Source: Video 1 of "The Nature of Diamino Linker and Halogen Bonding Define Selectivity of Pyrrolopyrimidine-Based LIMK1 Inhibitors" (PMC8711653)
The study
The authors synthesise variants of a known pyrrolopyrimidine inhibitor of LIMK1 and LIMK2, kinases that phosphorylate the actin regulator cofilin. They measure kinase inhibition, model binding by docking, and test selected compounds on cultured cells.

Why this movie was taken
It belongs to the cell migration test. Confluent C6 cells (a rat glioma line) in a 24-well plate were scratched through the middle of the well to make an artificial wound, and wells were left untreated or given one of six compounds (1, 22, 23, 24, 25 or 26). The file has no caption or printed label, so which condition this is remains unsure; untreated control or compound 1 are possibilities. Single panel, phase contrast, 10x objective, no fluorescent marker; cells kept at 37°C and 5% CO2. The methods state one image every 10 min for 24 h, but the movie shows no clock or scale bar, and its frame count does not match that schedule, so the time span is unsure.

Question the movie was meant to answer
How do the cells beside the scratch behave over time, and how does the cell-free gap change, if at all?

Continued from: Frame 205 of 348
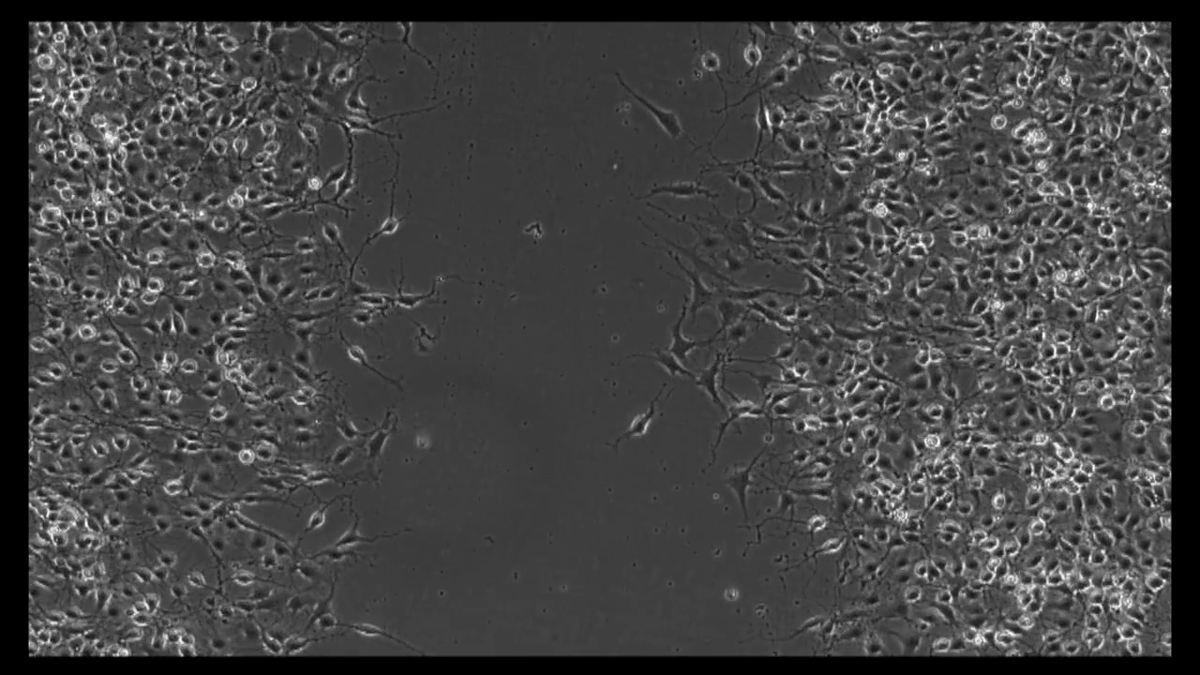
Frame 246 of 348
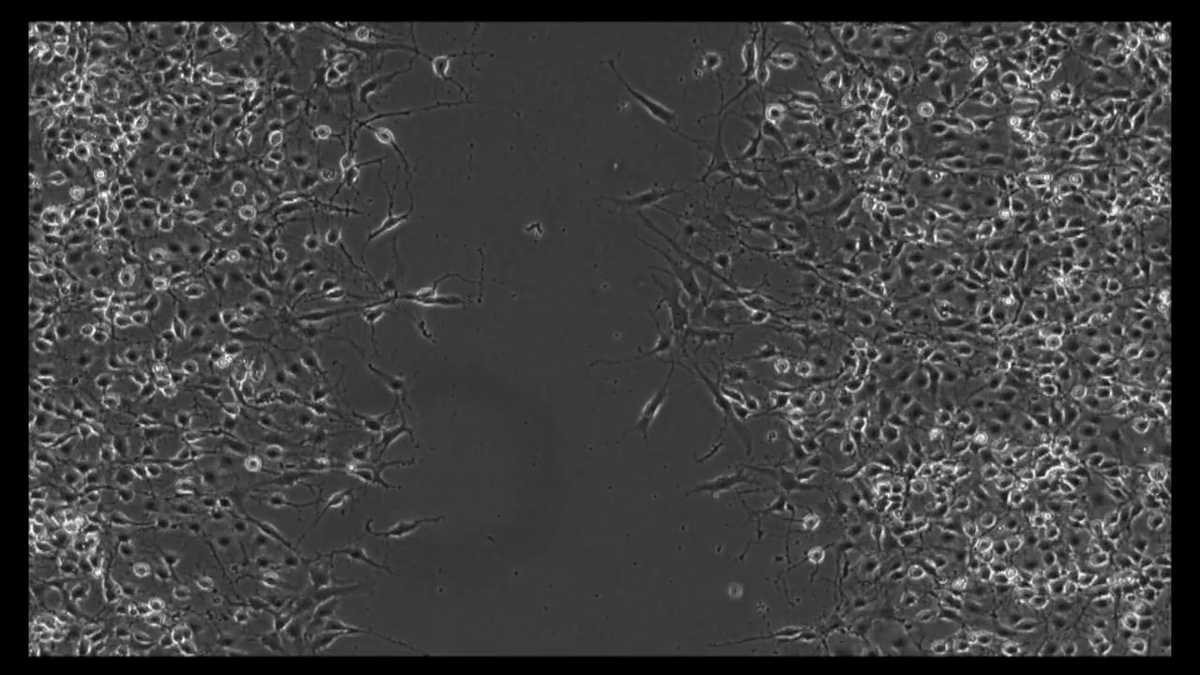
Follower cells now feed the front more than the old leaders do, and on the left flank several cell bodies catch up with their processes. One slides along its process into the gap, a spindle emerges lower down, and two bodies lie nearly end to end on the long central process. This fits myosin-driven translocation along adhesions already laid down. Two long processes bend parallel to the wound near a second, outer line of marks, which restores some support for contact guidance.

On the right flank, the two probable sisters swap roles: the one that lagged moves forward while the other holds its place. The star-shaped lower cell becomes a spindle pointing into the gap. The flat cluster draws together and its openings close, and the separated spindle seems to touch it again, so that release was probably not lasting.

Behind the right margin, more cells look flattened and phase-dark, probably spreading as crowding eases. The gap narrows modestly but stays wide.

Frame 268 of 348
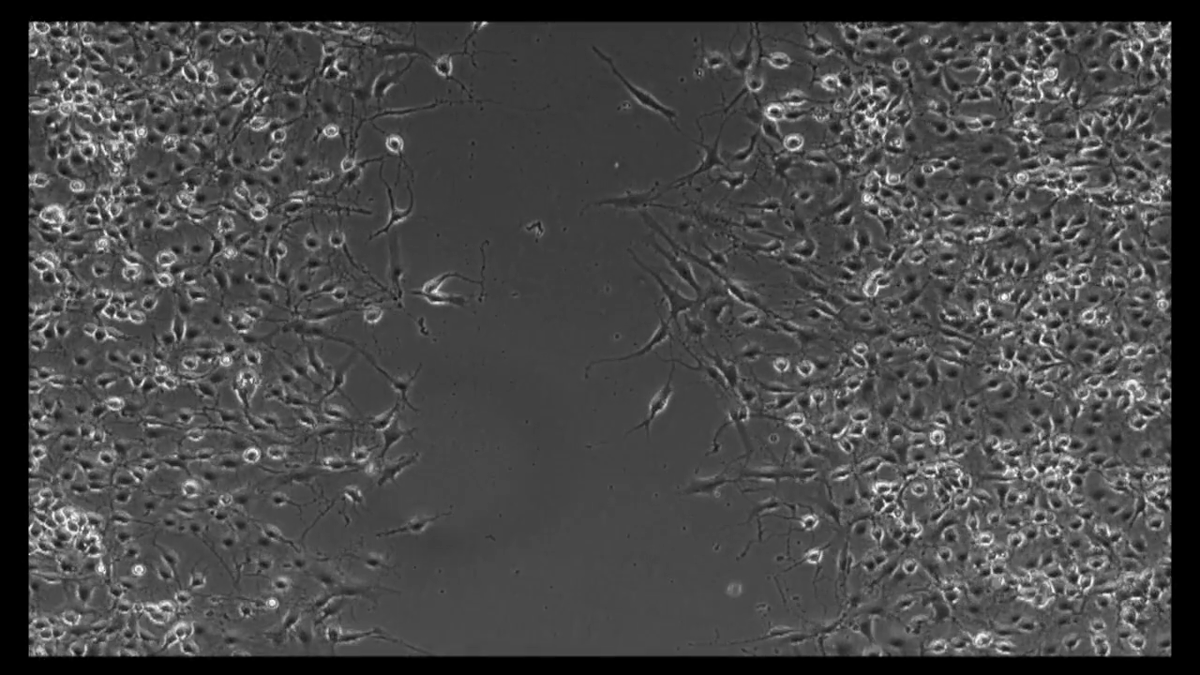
The front now reshapes more than it advances, with cells releasing some attachments and strengthening others. On the left flank, the pair lined up on the central process comes apart. The outer body loses its straight link to the margin, gathers into a short, forked shape and gains almost no ground, consistent with rear adhesions giving way. Each arm of the fork has its own bright edge, so it may be two overlapping cells rather than one with competing arms. A spindle just behind it becomes a phase-bright sphere, possibly entering mitosis, though the outcome is not yet visible. A cell higher on that edge also rounds up, still drawing a thin process behind it.

On the right flank, the probable sister nearer the open gap shortens its tail as its tip and body edge forward, a small but complete crawling step. The other lengthens with little body movement. In the cluster, more cells are drawn out into spindles toward the gap, while the once-separated spindle makes no net advance.

Deeper in the right flank, a bright rounded cell appears and becomes a doublet, probably another division. The gap narrows only slightly, at individual tips.

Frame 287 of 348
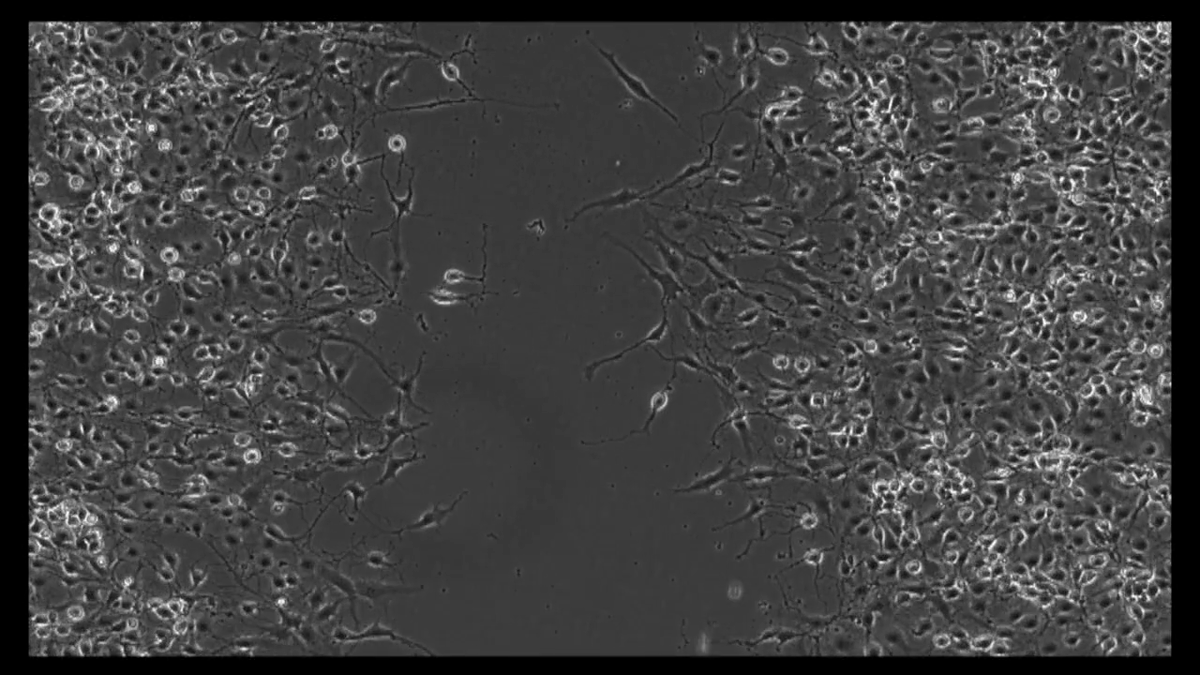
Individual cells now reach well into the gap, while the rest of the margin barely follows. At the outer tip of the right-flank cluster, one of the divided leader's daughters narrows into a thick spindle and pushes its front forward, staying joined to a cell behind it, so it probably stretches on firm rear contacts. Her sister, higher up, stays a long spindle with little net movement. Below them, a cluster cell thickens its leading process. The spindle that once broke from the first leader's group draws in its body and becomes compact and phase-bright, keeping a long, fine process in front, so it is losing spread contact without fully letting go. On the left flank, a cell near the wound edge sends a long, thin process past the outer line of marks.

The forked left-flank body separates gradually into two compact cells. No single rounded stage precedes it, so overlapping cells coming apart is more likely than division.

Deeper in that flank, a rounded cell becomes a doublet and quickly flattens, probably a division. Other spheres persist, including the one behind the separated pair, so rounding alone does not establish mitosis. The gap remains unbridged.

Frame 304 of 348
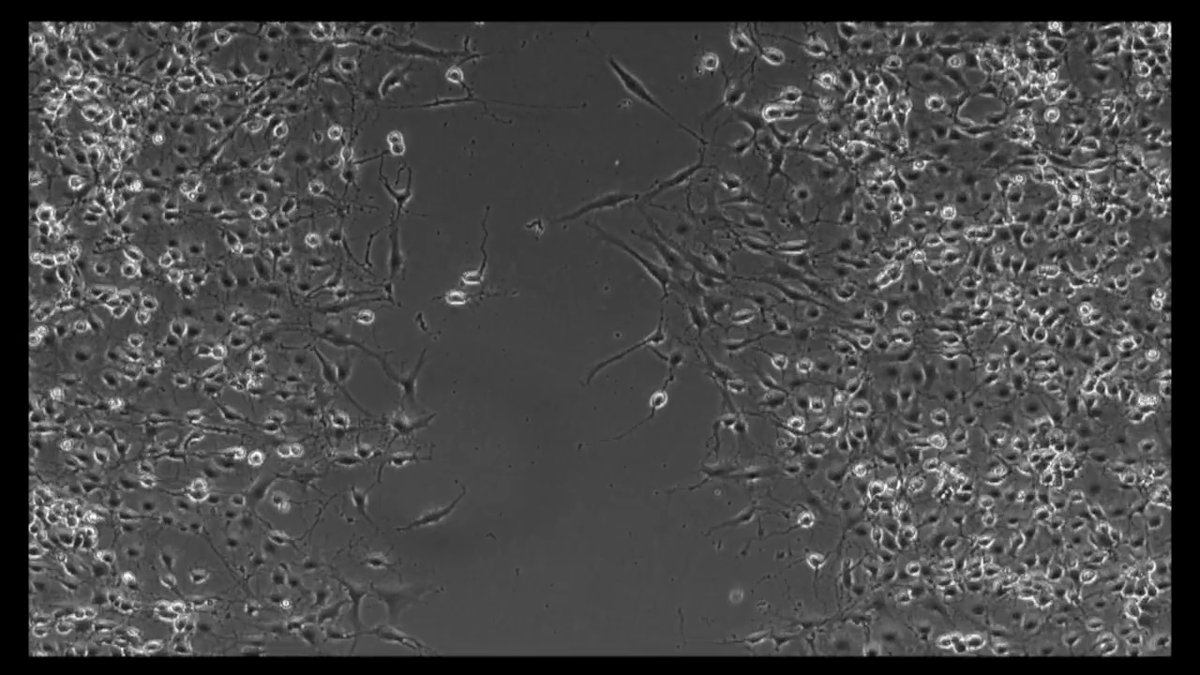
Cell division and slow crawling both continue at the front, while other leaders pull back, so the gap gains little. On the left flank, a long-lived sphere above a branched edge cell becomes a tight doublet late in the interval, most likely mitosis. The sphere behind the separated pair stays single, so it may be delayed in mitosis or rounded for another reason. The pair itself shifts gradually outward, both cells compact and phase-bright, and a fine process higher up reaches further.

On the right flank, the divided leader's daughter at the cluster's tip edges forward until its process nearly reaches a fragment of debris that has lain in the gap since the start, while its link to the cell behind thins, so rear contacts are probably loosening. Her sister above does the reverse, withdrawing its gap-facing end and moving slightly toward the margin. The spindle that once broke from the first leader's group finishes rounding into a sphere but keeps its long, fine front process, which could be early mitosis or simply weakened adhesion. Near the margin above, a flat cell roughens its outline and rounds up.

Behind the margins, cells mostly jostle and remain crowded.

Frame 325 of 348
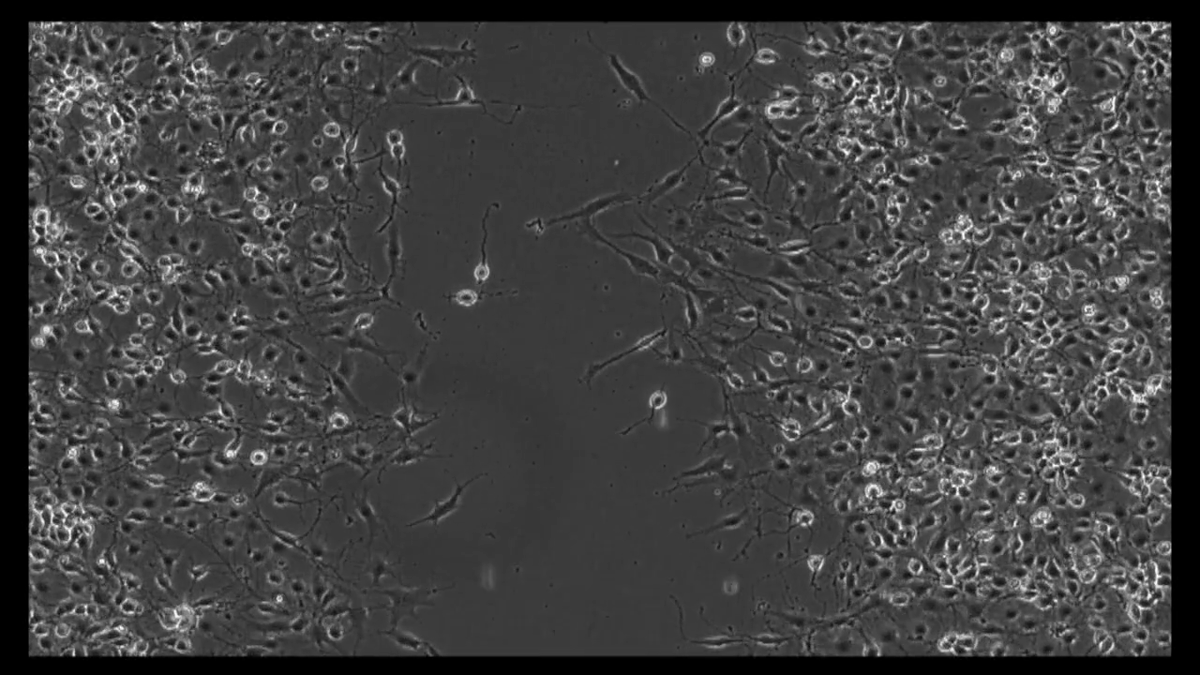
Some front cells complete short crawling steps, while rounded neighbours stay anchored and hold back closure. Low on the left flank, a solitary spindle moves its front, body and tail into the gap together, so protrusion, contraction and rear release are coupled there. The separated pair also shifts outward: its upper member moves a little way along its long process, yet both bodies stay compact and phase-bright. Above them, a rounded cell quickly loses its sphere and spreads against a long process without a visible doublet, further evidence that rounding need not mean division.

On the right flank, the daughter at the cluster's tip touches the fragment of debris with its front process, but its body barely follows, while a cell below bends a long process up to join its base. Another cluster cell thickens into a straight spindle. The rounded cell that was once the separated spindle stays a single sphere while its front process shortens, so mitosis remains unproven. Near the margin above, another sphere shrinks and turns brighter at its centre without dividing, possibly a dying or detaching cell. A lower edge cell brings its body forward and spreads a branched front.

The left-edge doublet remains two compact profiles, consistent with recent division. The gap stays wide.

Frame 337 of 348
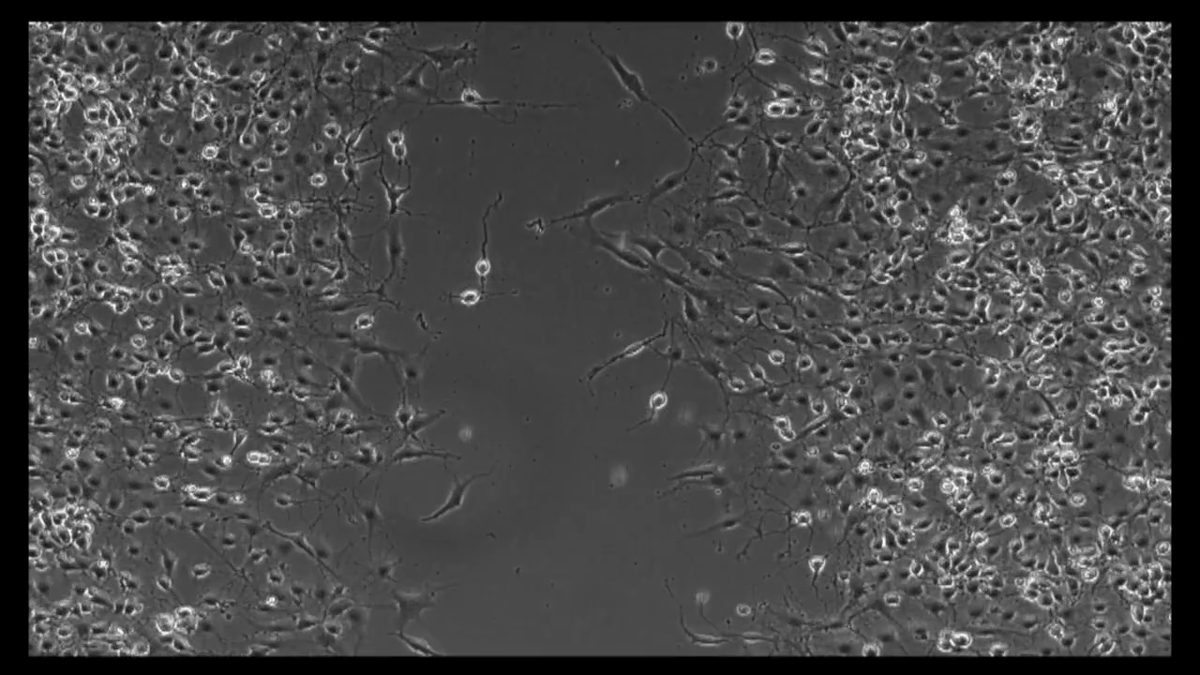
The gap is essentially stalled: single cells take short steps while others hold, divide or die back. Low on the left flank, the solitary spindle brings its body forward and bends, so protrusion, contraction and rear release still work together there. Two edge cells near it spread further, one drawing out toward the gap and one broadening into a flat, branched shape, probably by actin assembly at new adhesions. Higher up, the upper member of the separated pair lengthens its process slightly, but both bodies stay compact.

On the right flank, a spindle-shaped cell near the upper margin rounds up within a frame or two, splits into a doublet and flattens again, a rapid and complete division. Beside it, the shrunken sphere loses its bright outline and leaves only a faint remnant, so that cell has probably died or detached. The daughter at the cluster's tip thins its front process, which still reaches the debris, but its body does not follow, so that contact is not working as a firm foothold. The cell with the long curved process slims, and the sphere below it remains single.

Behind the left margin, a sphere becomes a doublet, most likely by division. Blurred bodies over the gap change place between frames and are probably floating rather than migrating.

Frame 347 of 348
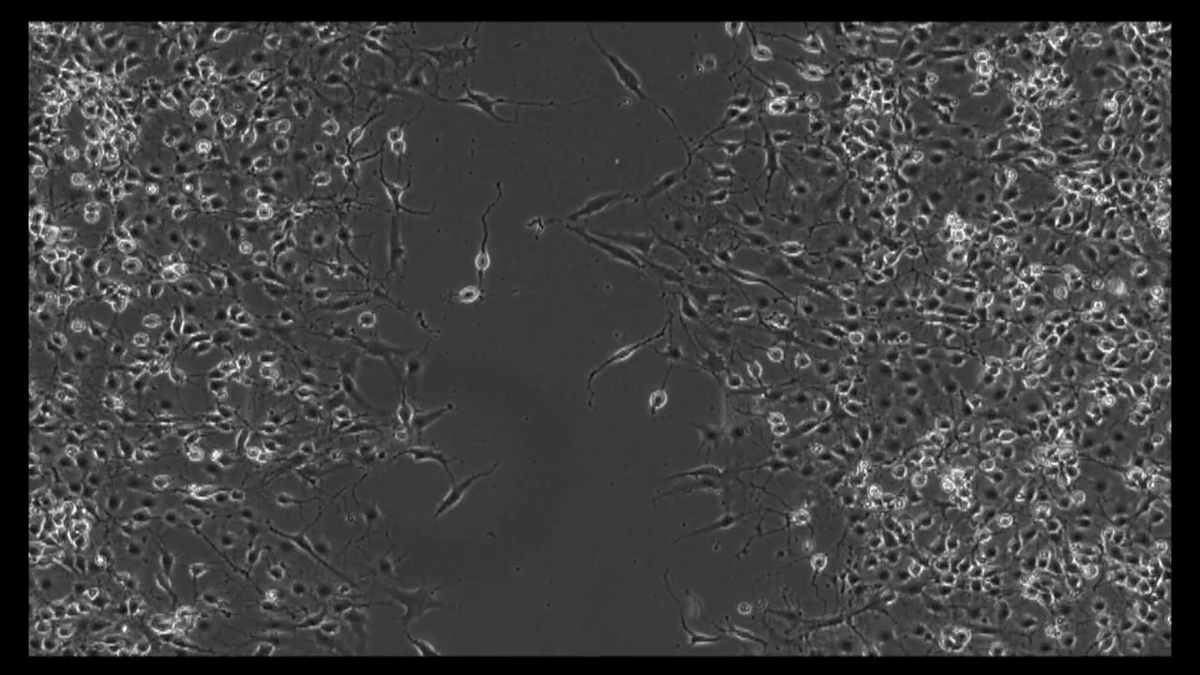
The front ends as it has behaved throughout: single cells remodel and take short steps, but the flanks never meet. High on the left flank, the compact cell on the long process flattens into a branched spindle without a visible doublet, so it is probably rebuilding adhesions rather than dividing. Low on that flank, the solitary spindle straightens and shifts its tip, body and tail slightly outward, while the separated pair stays compact.

In the right-flank cluster, the daughter at the tip draws its front back at the very end and leaves only a thin strand on the debris, so that contact gives way before the body has followed. A lower cell sends a long process to the same place, as if taking over the lead. Lower edge cells also extend processes. The cell with the curved front lengthens it further; the sphere below loses its front process and remains a single rounded cell, its mitosis still unproven.

Protrusion thus outpaces body translocation, and crowded cells behind still jostle without sheet movement. The limited closure is compatible with slow, uncoordinated glioma migration or with inhibition; without a matched control, LIMK status stays unresolved.

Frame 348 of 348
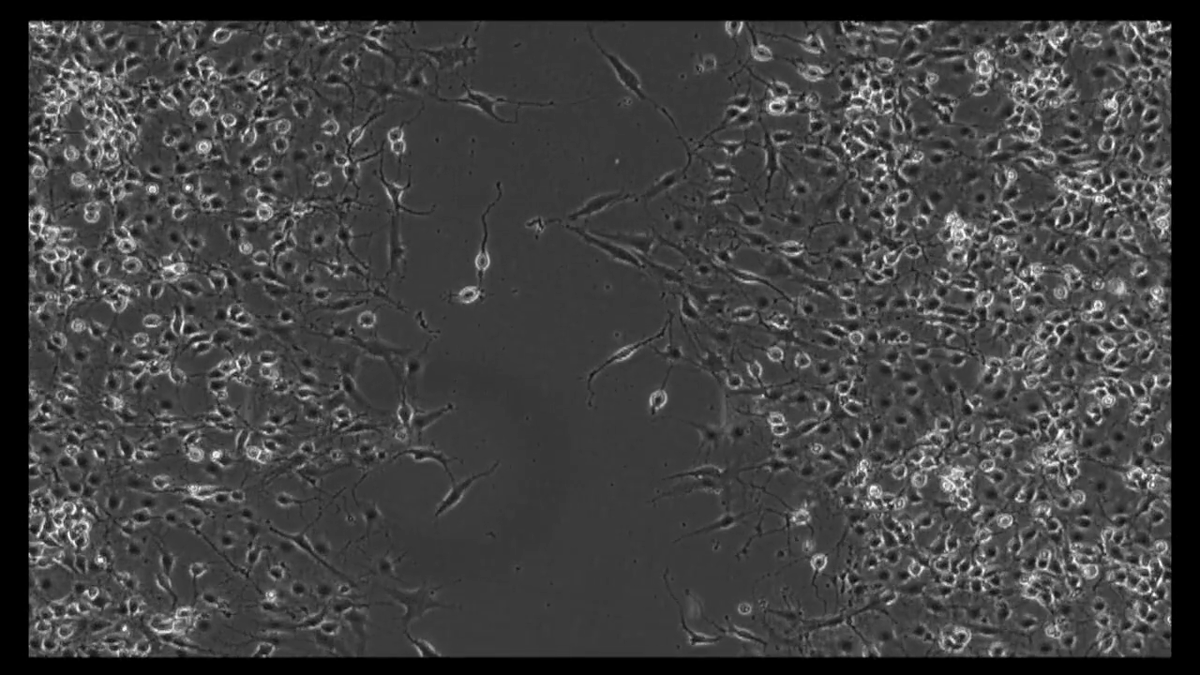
The cells show nothing new over this last step, because the frame repeats the preceding image apart from slight shifts in sharpness. The leaders on both flanks keep the same tips, tails and branches, the compact left-flank pair stays joined to its long process, and the crowded cells deep in the right flank hold their positions and outlines. This is not evidence that the cells have paused or that their adhesions are holding.

The movie therefore ends with the gap unbridged and some cells still rounded. The lone sphere below the right-flank cluster, once a free spindle, has not divided, so whether it is in mitosis remains unknown. The last image adds nothing about LIMK activity.

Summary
The wound gave edge cells open substrate on one side, and they entered it as loosely connected individuals, probably by cycles of actin-driven protrusion, adhesion, myosin contraction and rear release. By frame 54 most of both margins had moved forward by a cell width or more, with a few leaders far ahead. By frame 90 a right-flank leader had brought its body well into the gap, and from frame 117 followers caught up with leaders. That leader rounded up by frame 149 and divided by frame 155, so proliferation also supplied the front. One of its daughters later formed the tip of the right-flank cluster. Late on (frames 287 to 348), single cells took short steps while others stayed rounded, divided or withdrew, and one rounded cell probably died or detached (by frame 333).

The gap lost a little more than half of its area, but closure slowed steadily: about a quarter was gone by frame 90, about 40% by frame 172, half by frame 246 and just under 60% at the end. The movie contains 145 distinct images, each shown for two or three frames, which matches the stated 24 h at one image per 10 min. Times below rest on that match, since the movie carries no clock.

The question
The movie answers the descriptive question clearly. Edge cells polarise, extend long processes and crawl individually, without moving as a sheet. The gap narrows from both flanks but is never bridged (frames 1, 90, 205, 304 and 348). Closure is only partly attributable to migration, because cells also divide (frames 155, 165, 185, 300 and 335). A speed in micrometres cannot be given without a scale bar. The movie does not show whether LIMK was inhibited, because its condition is unlabelled. Compared with five of the paper's six other movies, closure here is slow: four of them, also unlabelled here, close completely in the same number of frames, while Video 2 loses only about a third of its gap. This could reflect a compound, but differences in plating or cell state are not excluded, since cells in this movie and Video 2 also look more compact.

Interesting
First, rounding lasts for very different times. Two cells went from sphere to division in roughly half an hour (frames 149 to 155 and 328 to 335). Another stayed rounded for nearly 3 h before dividing (frames 258 to 300), as did one behind the right margin (frames 146 to 185), and one stayed single for about 4 h to the end (frames 287 to 348). A LIMK inhibitor is known to cause dose-dependent spindle defects in A549 cells (PMC4770715), so delayed mitosis is possible, but so is weak adhesion before mitosis begins. My confidence is low. Imaging a DNA marker live, with a phospho-histone H3 stain at the end, across inhibitor doses would separate these.

Second, left-flank cells stretched along a line of marks left on the substrate (frame 90), and right-flank processes reached debris that had lain in the gap from the start (frames 76, 313 and 348). Contact guidance or trapped adhesive material could explain this. Confidence is moderate for the line and low for the debris. Comparing scratches with barrier-made gaps or patterned grooves would test it.

Third, a compact left-flank pair kept a very long process while its bodies barely advanced (frames 304 to 348). Protrusion may be uncoupled from contraction or adhesion release. Confidence is moderate for the behaviour and low for the cause. Live actin and paxillin reporters, with myosin or LIMK inhibition and washout, could test it.

